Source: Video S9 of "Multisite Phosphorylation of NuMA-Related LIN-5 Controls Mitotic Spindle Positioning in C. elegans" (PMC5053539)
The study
LIN-5 (related to mammalian NuMA) is part of a protein complex at the cell cortex that works with the motor dynein to pull on microtubules and position the spindle. The authors change single phosphorylated residues of LIN-5 by CRISPR/Cas9 and test what this does to cell division in worms and early embryos.

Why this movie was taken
It is a representative spindle-severing experiment in a one-cell embryo carrying lin-5[T168S,T181S], in which two threonines in the N-terminus are replaced by serines, which can still be phosphorylated. GFP::tubulin (shown in grey) marks microtubules. A UV laser is used to cut the spindle midzone at anaphase onset, and the speed of each spindle pole after the cut is used as a measure of cortical pulling force. Single panel, spinning disk confocal, anterior to the left, 20°C, one frame every 0.5 s, 43 frames. No clock or scale bar is visible in the supplied frames; the exact frame of the cut is not stated.

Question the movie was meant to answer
How do the anterior and posterior spindle poles move after the spindle is cut in this mutant, and how fast?

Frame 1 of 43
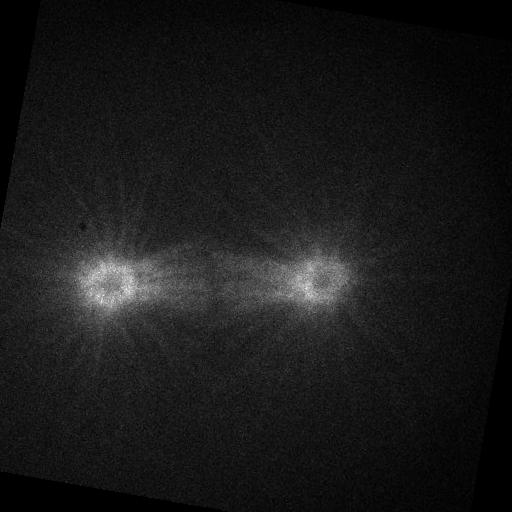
The spindle of this one-cell *C. elegans* embryo is still intact, bridging two centrosomes and held between opposing pulls. GFP::tubulin shows microtubules running from both poles toward a slightly dimmer band midway, probably where the unlabelled chromosomes exclude tubulin, which fits late metaphase or the very start of anaphase. Each centrosome appears as a bright ring around a tubulin-poor core, as expected if pericentriolar material nucleates microtubules around the centrioles. Astral microtubules fan out from both, most clearly around the brighter anterior pole, though focus could contribute to that difference.

From other work, Gα, GPR-1/2 and LIN-5 anchor dynein at the cortex. Dynein walking toward the minus ends of astral microtubules, together with their depolymerization, pulls the centrosomes outward. Stronger net pulling at the posterior normally shifts the spindle that way, making division unequal. The cortex and motors are unlabelled here, so their action must be read from pole movement.

While the midzone links the poles, each pole's motion reflects both sides' forces. Cutting it should free them, so that their speeds report the net pull on each aster, against cytoplasmic drag. The test is whether LIN-5 carrying serines at 168 and 181, still phosphorylatable, supports strong, posterior-biased pulling.

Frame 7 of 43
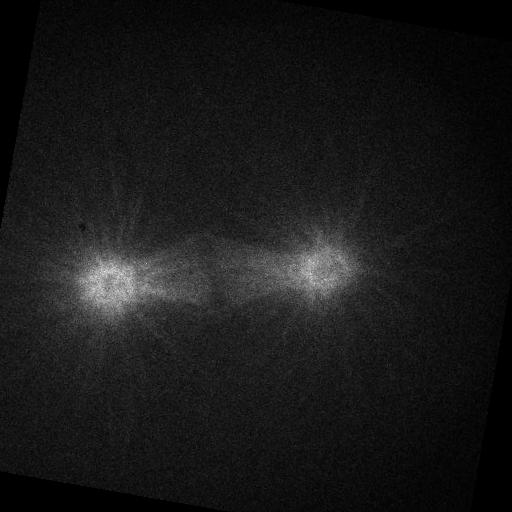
The spindle still behaves as one connected rod, but it has begun to tilt. The posterior centrosome creeps sideways toward one flank almost from the start and speeds up, covering about 6% of the spindle length by the end. The anterior one first shifts slightly the same way, then turns back to roughly where it began, so only in the last 2 s do the poles move in opposite directions. Their separation grows by only 2–3%.

Sideways motion with so little elongation suggests that pulling on the posterior aster has become unequal between the two sides of the cell. In wild-type embryos, such imbalances drive posterior-biased rocking around anaphase, as cortical motors on one side engage more microtubules. This could be the start of such a swing, but one movement is not yet an oscillation.

The dim band between the half-spindles does not widen or deepen clearly, so the chromosomes probably remain aligned. With no sudden recoil of the poles, there is no sign that the cut has released them. The centrosome cores look less hollow, possibly from a small focus change.

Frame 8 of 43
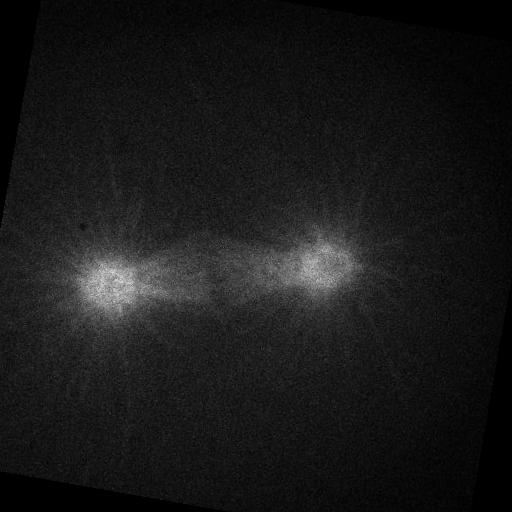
The spindle still holds its two poles together. In this half second their separation hardly changes, while the posterior centrosome moves a little further toward the same flank, at about the pace of the preceding second, and the anterior one stays almost in place. The tilt is therefore still growing steadily, as expected if pulling on the posterior aster remains slightly unbalanced, but one continued movement adds little to the case for rocking.

The spindle's middle keeps its strength: GFP::tubulin in the half-spindles and in the dim band between them is as bright as half a second before, and the band is no deeper or wider. There is thus no sign of microtubules being broken or bleached at the midzone. Together with the absence of outward recoil, this says that the laser has not yet cut the links that hold the poles against the cortical pull. The posterior centrosome's hollow core is clearer again, probably a small focus change.

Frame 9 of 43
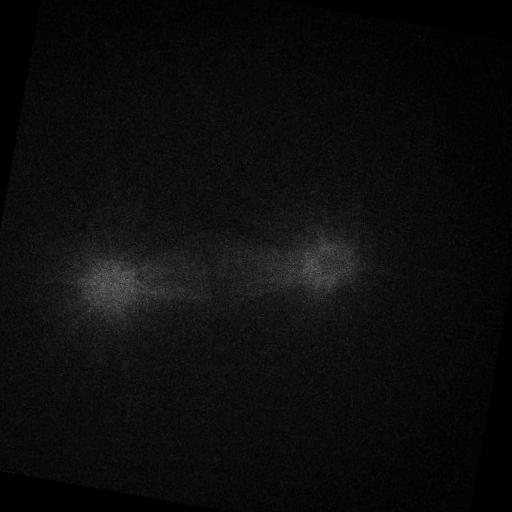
The two spindle poles have not separated: both centrosomes sit almost exactly where they were half a second ago, so the cortical pull has not yet visibly carried either one outward. GFP::tubulin has dimmed to about half across the whole embryo, with asters, half-spindles and cytoplasm fading together. A cut confined to the midzone could not do that, and depolymerization would release tubulin into the cytoplasm rather than darken it too. The drop is therefore most likely an interruption of the imaging light partway through the exposure, as the system switches over to the UV laser.

The midzone shares in this dimming but is not lost. The band between the half-spindles stays well above the cytoplasm and keeps nearly the same proportion to its neighbours as before, so microtubules still appear to bridge the two halves. The spindle is thus probably still whole, and this frame falls just before the cut rather than after it.

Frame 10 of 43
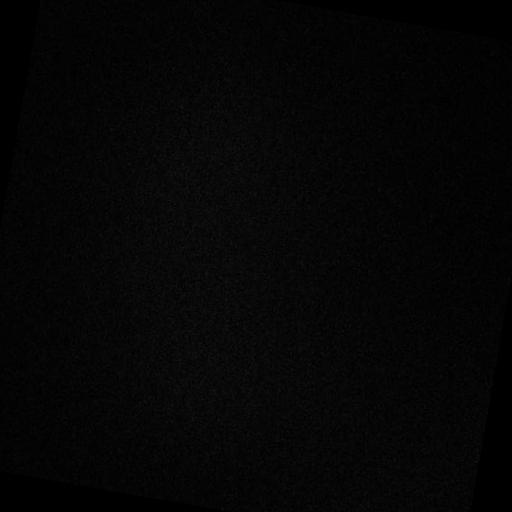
The spindle cannot be followed in this frame: neither centrosome, aster nor half-spindle stands out, and brightening reveals only a diffuse glow that does not follow the spindle axis. Two full asters would not be expected to depolymerize within half a second of a cut aimed at the midzone, and tubulin released from them would still fluoresce in the cytoplasm. The excitation light or camera exposure was therefore almost certainly interrupted, which strengthens the earlier reading that the dimming came from the optics.

The UV cut is probably being made during this dark interval, though no severing is visible. If so, dynein anchored through LIN-5 may already be pulling the freed asters apart unseen. The first part of the recoil could then be missed, so the pole positions when GFP::tubulin returns, compared with those before the blackout, will matter for judging the initial speed.

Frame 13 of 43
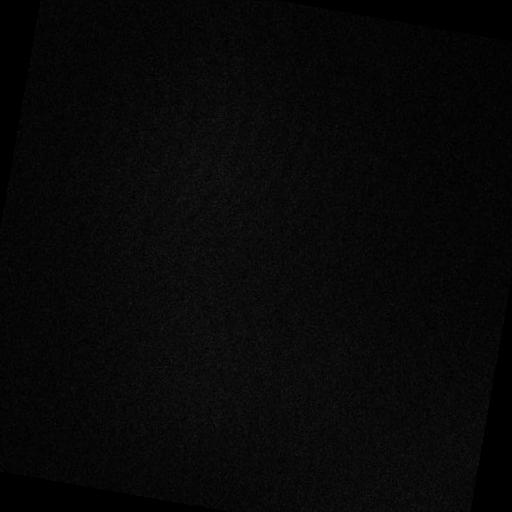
The spindle remains hidden for this whole 1.5 s, so the movie cannot yet say whether the poles have been released. Neither centrosome nor any microtubule array rises above the noise. The diffuse glow becomes nearly half as bright again, still without half-spindle or aster shape, so it does not report tubulin reorganizing. It carries faint fringes, as stray laser light would give, which suggests that the UV laser is firing on the midzone during this interval, though the cut itself is unseen.

The blackout has now lasted long enough to matter for the force measurement. In the study's control embryo, freed poles move apart together by about 9% of the spindle length per second and hold that pace for several seconds. If the midzone was severed early in this interval, LIN-5-dependent pulling could already have carried the asters apart by about a tenth of the spindle length. If the laser is still cutting, the remaining microtubules may still hold the poles. The pole separation when GFP::tubulin reappears should help to distinguish these cases.

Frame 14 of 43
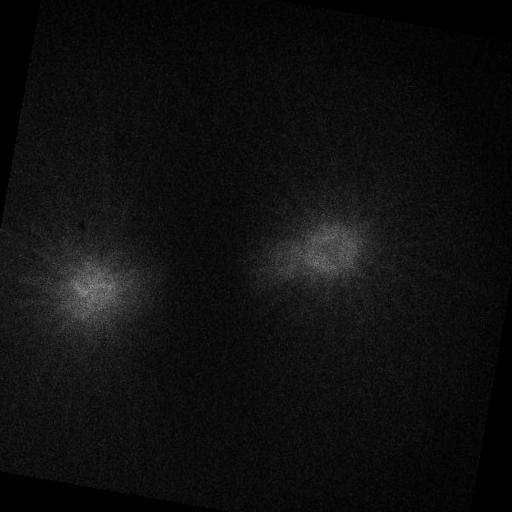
The spindle has been severed and its poles are already moving: GFP::tubulin returns as two separate asters, with a wide, empty gap where a narrow dim band lay between the half-spindles before the blackout. The poles are roughly 10–15% farther apart than when last seen. The anterior centrosome has made about two-thirds of that outward step, while the posterior one has moved at least as far sideways, continuing its earlier swing and increasing the tilt. The cut was therefore made during or just before the roughly 2 s of darkness, and the return of both asters confirms that the centrosomes kept their microtubules throughout.

A tapered half-spindle remnant still points inward from the posterior centrosome, while the anterior one keeps only a shorter, more diffuse one. The gap combines outward pulling, probably by LIN-5-anchored dynein, with loss of the cut microtubules and UV bleaching. The bleaching shows as a dark band that crosses the cell well beyond the spindle, so cytoplasmic GFP::tubulin was hit too. The gap's width alone is thus not a measure of recoil.

Because the first pole movement went unseen, initial speeds cannot be read from this frame. Astral microtubules still reach outward from the anterior pole, leaving it able to be pulled.

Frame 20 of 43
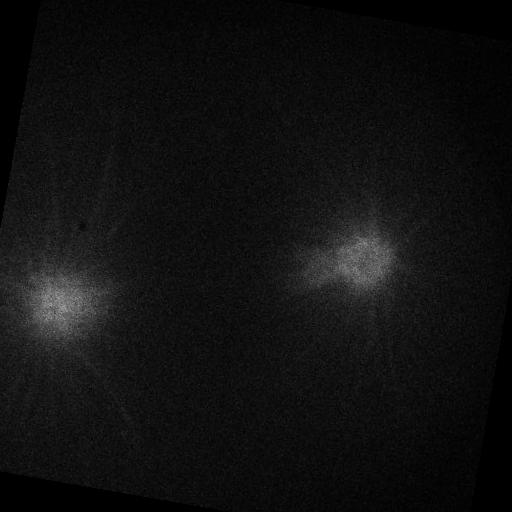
Cortical pulling is now carrying the two freed asters apart. Over 3 s the centrosomes separate steadily by more than a quarter of the pre-cut spindle length, with no spring back. LIN-5[T168S,T181S] therefore probably still supports dynein pulling at both ends of the cell.

The two poles cover almost equal distances, each about 5% of the pre-cut spindle length per second, and neither clearly slows. In the study's control embryo the posterior pole moves outward about 1.4 times as far as the anterior in the first 6 s, but that bias is not clear here; the dark interval may have hidden some of it.

Sideways movement goes on too. The anterior pole shifts toward its flank in the first 2 s and then nearly stops, while the posterior pole ends its earlier swing and turns back toward the opposite flank. Pulling is thus not purely along the long axis.

The posterior half-spindle remnant trails its centrosome and shortens slightly, as expected if its cut microtubules are depolymerizing while the pull comes from the cortex ahead. The bleached band between the asters begins to brighten without any fibres, which suggests that soluble GFP::tubulin is diffusing back while no microtubules rebuild the midzone.

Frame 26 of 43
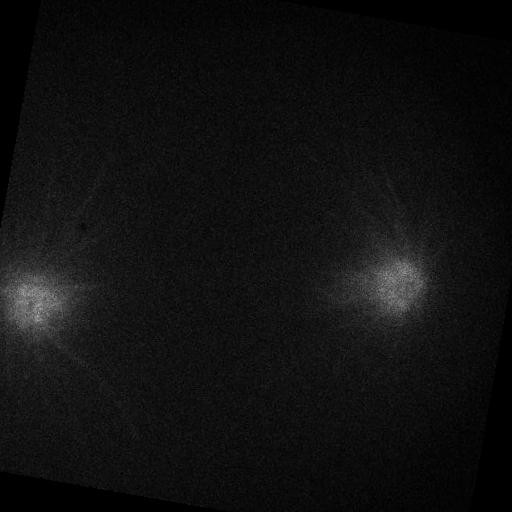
The posterior aster is now outrunning the anterior one. Over these 3 s its centrosome covers about a third more distance along the axis and roughly 1.6 times as much in total, so the posterior bias that was unclear earlier starts to show. The difference arises mainly because the anterior pole slows to about three-quarters of its earlier pace, while the posterior one on average keeps its outward speed. Stronger posterior pulling could do this, but so could an anterior aster running out of room near its cortex, so it is not a clean force ratio.

The posterior pole's outward movement slows late on while its sideways drift quickens, reducing the tilt between the poles. Probably the lateral cortex is winning more of the pull as the aster nears the posterior end. Astral fibres toward the flank it is leaving slant back as the centrosome moves on, and a single curved path is not yet rocking.

The half-spindle remnant shortens further and fades into a diffuse trailing tuft, consistent with continued depolymerization, though bleaching or focus may contribute. The slowing of both poles along the axis suggests the fast recoil is ending.

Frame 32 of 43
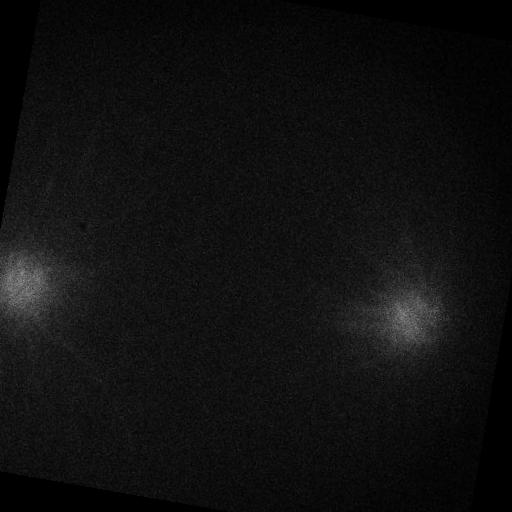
The fast outward recoil is largely over, and what remains is mostly sideways. Over these 3 s the two centrosomes gain only about 6% in separation and share it nearly equally, so the posterior's axial advantage has faded. Both asters are probably close enough to the cell ends that pulls from the nearby cortex balance, or that microtubules meeting it resist further approach.

The posterior pole moves steadily across the cell, covering more than three times as much distance sideways as outward. Its sideways speed is close to its outward speed during the recoil, so the force on this aster has been redirected more than lost. The anterior pole drifts about half as fast toward the opposite flank, and the line between them now tilts the other way. With no midzone visible to couple them, LIN-5-dependent pulling on each aster's flanks could drive this, but slight embryo rotation or cytoplasmic flow could also contribute. The posterior pole's return across the cell is closer to rocking, though a full cycle has not been seen.

Astral fibres on the flank the posterior pole leaves fade and its centrosome looks more diffuse, consistent with microtubule loss and spreading pericentriolar material, although bleaching or defocus could do the same.

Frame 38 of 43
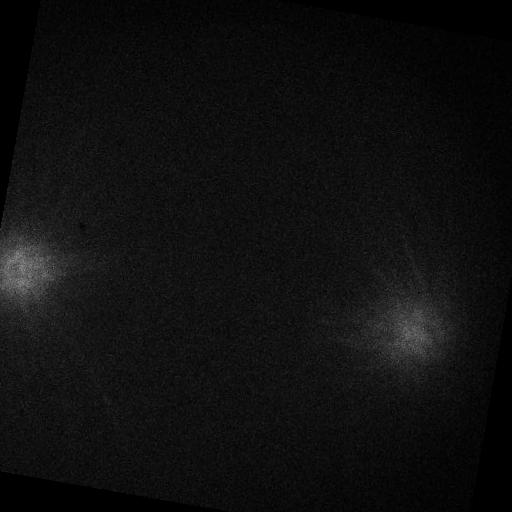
Outward recoil has all but ended, leaving the two asters to settle sideways. Pole separation grows by only about 2% over these 3 s, nearly all from the posterior centrosome, while the anterior one holds its place along the axis. The pulls on each aster now probably balance along the axis, perhaps with microtubules pushing back, though the cortex itself cannot be seen.

The poles continue toward opposite flanks, deepening the reversed tilt. Both move mostly in the first half of the interval, then slow almost to a stop. As a centrosome nears one flank, microtubules stretched toward the far side, or compressed on the near side, could oppose LIN-5-dependent pulling. A turning point of rocking would also look like this, but neither pole clearly reverses.

Fine fibres again extend from the posterior aster toward the flank it left, so their earlier fading was probably at least partly defocus rather than lasting microtubule loss. Both asters therefore still have microtubules through which motors could pull.

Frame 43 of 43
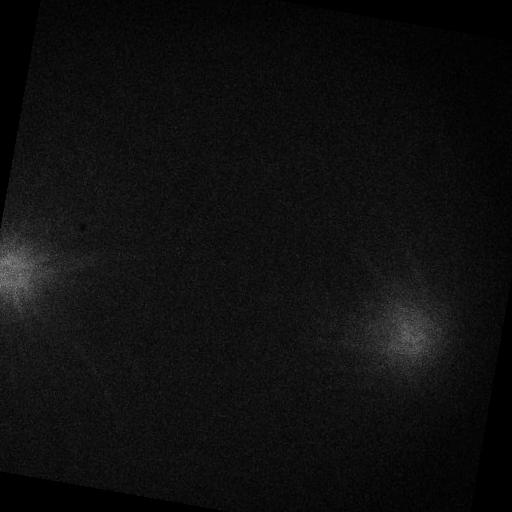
The two asters have almost reached their resting places near the cell ends. Over these 2.5 s the anterior centrosome creeps outward and the posterior barely moves along the axis, so separation grows by only about 1–2%. The anterior aster is partly cropped, which makes that creep uncertain. The posterior pole inches further toward the same flank late on, and neither pole swings back clearly, so full rocking is never shown.

Fine astral fibres still radiate from the posterior aster, and a long, gently curved one runs from the region of the anterior aster toward a flank through most of the interval. The stop is therefore probably a balance of pulling, pushing and drag rather than wholesale loss of microtubules. A short tuft still points inward from the anterior pole, but nothing rejoins the asters.

Overall, LIN-5[T168S,T181S] appears to support pulling on both poles, with a modest posterior advantage in mid-recoil. Measured against its own spindle length, the visible recoil is about as fast as in the study's control embryo, which fits normal pulling. Absolute speeds still need a scale and the hidden initial phase, and one embryo of each kind cannot show equivalence.

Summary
In this one-cell embryo, astral microtubules link each centrosome to the cortex, where LIN-5 is known to activate dynein-dependent pulling (PMC6214656). The midzone ties the two poles together. For the first 4 s the intact spindle tilted but hardly lengthened. At 4 s GFP::tubulin dimmed everywhere, with the spindle still whole, and it was invisible until about 6 s. The cut probably fell in this dark interval. At 6.5 s two separate asters reappeared, already roughly 10–15% farther apart than at 4 s, so some recoil was missed. The anterior centrosome had made most of that hidden outward step, while the posterior one moved mainly sideways.

The poles then moved apart steadily, at similar speeds until 9.5 s. From then until 12.5 s the posterior pole led modestly, mainly because the anterior one slowed. The posterior half-spindle remnant shrank, and the bleached cytoplasm between the asters recovered without new fibres. Outward motion slowed strongly by 15.5 s, while the posterior pole, which had already turned back, crossed toward the opposite flank at close to its recoil speed. By 21 s the poles were nearly at rest, close to twice their initial separation. The balance of cortical pulling, pushing and drag probably set where they stopped, but motors were not visible.

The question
Largely answered for this embryo. Both poles recoiled after the cut, so LIN-5[T168S,T181S] probably supports substantial cortical pulling at both ends (frames 14–26). From frames 14 to 20, each moved roughly 5% of the pre-cut spindle length per second. If that length was about 14 µm, an assumed value, this is near 0.7 µm/s, only a rough guess without a scale bar. The posterior pole was faster in frames 20–26, but the anterior pole's larger step during the blackout makes total outward travel nearly equal from frames 9 to 26.

The study's other movies give a comparison. In the first 6 s after reappearing, the poles separated by about 9% of the spindle length per second here and about 9% in the control, but only about 1–2% in the T168A,T181A and T168D,T181D embryos. The serine embryo thus recoils like the control, suggesting that residues that can still be phosphorylated preserve pulling. Outward travel was more evenly shared here (posterior about 1.1 times anterior) than in the control (about 1.4 times). Each is one embryo, so peak speeds, a change in posterior bias and wild-type equivalence are not shown; they need calibration and many embryos.

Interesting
1. The poles drift toward opposite flanks after the midzone is cut (about 12–18 s). The posterior pole takes about 11 s to cross from one side to the other, close to half the roughly 25 s period of normal spindle oscillation (0.04 Hz, PMC5071606), so the rocking machinery may go on acting on separate asters. Embryo rotation or flow could contribute, and only one crossing is seen. Confidence in the motion is high, in the cause low. Tracking yolk granules and the cell outline, and depleting GPR-1/2, would test this.

2. Centrosomes change from hollow rings to filled or diffuse shapes. Elsewhere, pericentriolar material weakens at anaphase onset (PMC7147112) and cortical pulling helps disperse it (PMC5829501), and release might hasten this. Confidence is low, because defocus and bleaching look similar. Z-stacks of labelled SPD-5, with and without cutting or LIN-5 depletion, would separate these.

3. The posterior half-spindle remnant is more conspicuous than the anterior one after the cut, whereas the anterior pole makes the larger hidden outward step. An off-centre cut, or links left on the posterior side, could explain both, but the posterior pole was also swinging sideways at the time. Confidence is low to moderate. Varying the cut position, with labelled chromosomes and imaging during the cut, would show whether remnants bias pole speed.

